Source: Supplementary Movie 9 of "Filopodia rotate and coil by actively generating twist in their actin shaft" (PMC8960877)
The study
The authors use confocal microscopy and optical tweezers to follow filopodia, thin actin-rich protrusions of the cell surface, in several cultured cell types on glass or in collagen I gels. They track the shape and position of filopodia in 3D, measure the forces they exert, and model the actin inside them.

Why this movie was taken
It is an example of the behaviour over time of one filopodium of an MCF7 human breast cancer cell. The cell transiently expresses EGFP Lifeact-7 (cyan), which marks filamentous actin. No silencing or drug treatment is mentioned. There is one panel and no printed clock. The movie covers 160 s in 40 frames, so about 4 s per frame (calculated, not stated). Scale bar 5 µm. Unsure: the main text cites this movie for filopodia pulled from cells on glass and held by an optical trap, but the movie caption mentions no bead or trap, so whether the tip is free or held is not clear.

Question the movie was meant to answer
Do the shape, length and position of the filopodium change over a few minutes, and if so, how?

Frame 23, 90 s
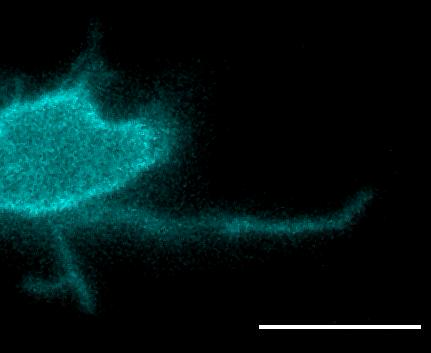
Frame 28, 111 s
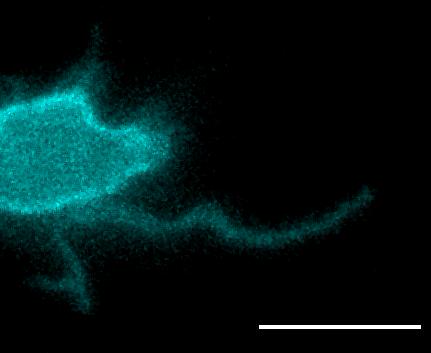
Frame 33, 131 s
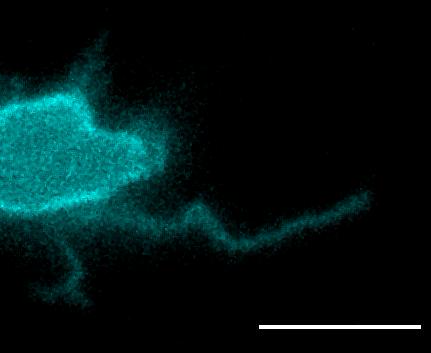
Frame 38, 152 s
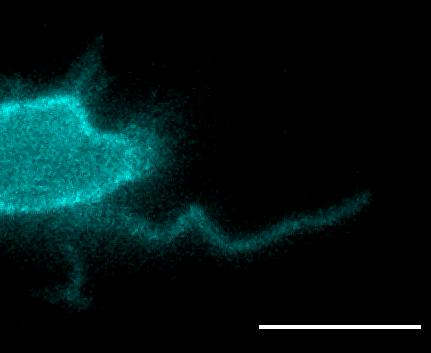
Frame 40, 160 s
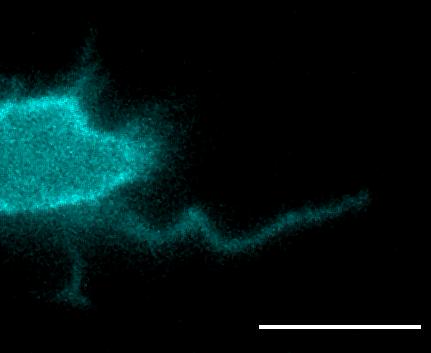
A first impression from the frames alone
Bending localises: a broad wave condenses into one tight, lasting zigzag. Seen: early bends lie about 4 µm apart, and by 41–78 s the shaft forms one broad bow. From 94 s a bump and trough form about 2 µm apart, then crowd to just over 1 µm by 131 s and hold this spacing to the end. The bump creeps rootward by only about 0.5 µm while the trough moves much further toward it. Known: a passively relaxing elastic rod tends to lose short-wavelength bends first. Inference: sharpening therefore suggests continuing or rising load, or a soft spot. Candidates are twist turning into a local coil, compression focused where the bundle is thin or poorly crosslinked, or a break in the actin core inside an intact membrane tube.

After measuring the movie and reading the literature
A filopodium's gentle waves tighten into a coil
In one thin finger of one breast cancer cell a tight zigzag forms and sharpens for about a minute; the authors' own 3D tracing of this finger indicates that the zigzag is a coil seen from the side.

Filopodia are slender, actin-filled fingers that bend, rotate and pull. The first reader saw one on an MCF7 cell go from broad waves to a tight zigzag, and proposed twist, focused compression or a break.

What is seen, in one filopodium: the zigzag appears at 94 s with bump and trough 2.05 µm apart. The gap shrinks to 1.34 µm at 131 s and 1.12 µm at 160 s, while height roughly doubles. The trough moves rootward about three times faster than the bump (22 against 7 nm/s), and median peak projected curvature rises from 1.5 to 3.8 per µm.

What speaks against the claim as written: tightening slows after 131 s but does not stop. The bow is not seen to condense; the middle of the shaft doubles and blurs first, and the zigzag emerges from it. Most sharpening is at the bump, not the trough. The shaft also comes into better focus, but a blur control shows this accounts for only part of the curvature rise and little of the spacing change. The bump's creep is about that of the retreating cell lobe.

What it is: the movie is flat, so depth cannot be tested here. The paper's Supplementary Fig. 1 and Fig. 7d,e give 3D tracks of this same filopodium, from open arc to hairpin and loop, described as helical coiling. Fig. 4d shows another filopodium's bend closing into a loop. A coil seen from the side is therefore the best reading, and the reader's first candidate is supported in form.

What is untested: the cause. The authors infer accumulated twist; no torque or perturbation was measured on this filopodium. Compression is weakened because the tip does not move inward and the cell lobe retreats, though the root was not tracked. A soft segment, as in growth-cone filopodia, remains open. No break in the actin signal is visible. Rotation may add to the apparent tightening.

A caution: by positions read by eye, the Supplementary Fig. 1a images labelled 20 and 60 s match about 135-160 and 115-123 s of the movie, so they appear swapped. Whether their tracks are also swapped is unknown, so it is uncertain when the full loop existed.

A similar kink was seen by eye in one of four other movies. The coil is already in the paper; only its time course, from a single event, is added.

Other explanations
1. Unchanged 3D curve rotating into view or into focus: about 15% as the whole account. For: focus improves as the zigzag sharpens. Against: blur control leaves most of the change; published 3D tracks differ in shape. A share of the tightening may be rotation; not measurable here.
2. Crowding by rootward flow or axial compression without twist: about 30% as main driver. For: trough 22 nm/s, bump 7 nm/s. Against: the tip does not move inward, the cell lobe retreats from it, and the bump's creep may be only that retreat. The root itself was not tracked and actin flow was not measured.
3. Soft or cofilin-rich segment setting where the bend forms: about 20%, can coexist with 2 or twist. For: bends and kinks at cofilin-fascin transitions in growth cones (PMC9068697). No marker here.
4. Broken actin core: under 10%. Lifeact signal shows no gap through the corners; a sub-resolution break is not excluded.
5. Tracking or drift artefact: under 3%; visible by eye, monotonic.

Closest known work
PMC8960877 (source, opened) is nearest: same filopodium, same zigzag, read as a helical coil with 3D tracks, plus Fig. 4d showing a bend tightening into a loop. Left as new: only the time course and unequal corner speeds in one filopodium.
PMC9068697 (opened, passages): kinks, waves and inflection points in neuronal growth-cone filopodia at the cofilin-fascin transition, with kinks in tomograms; other cell type, no measured coil tightening.
PMC3605414 (opened, passages): static theory of helical bundles in a membrane tube; no localisation over time.
Earlier HEK293 work on helical buckling is cited in the source text; recalled as a 2015 paper, not found by search, not opened.

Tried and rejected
Minimal-path trace: smoothed the corners and gave spurious root-end curvature; replaced by column fits, unreliable in blurred frames 14-22. Bright, thick bump from width and intensity along the normal: profiles overlap at a sharp bend. Rising length as evidence that length returns from depth: dropped, because a fixed window must lengthen as the curve gets wavier. Bump creep as flow: weakened, because it equals cell-edge retreat. Broken core: no gap seen. Searches for kinked or flow-driven filopodia gave no closer match.

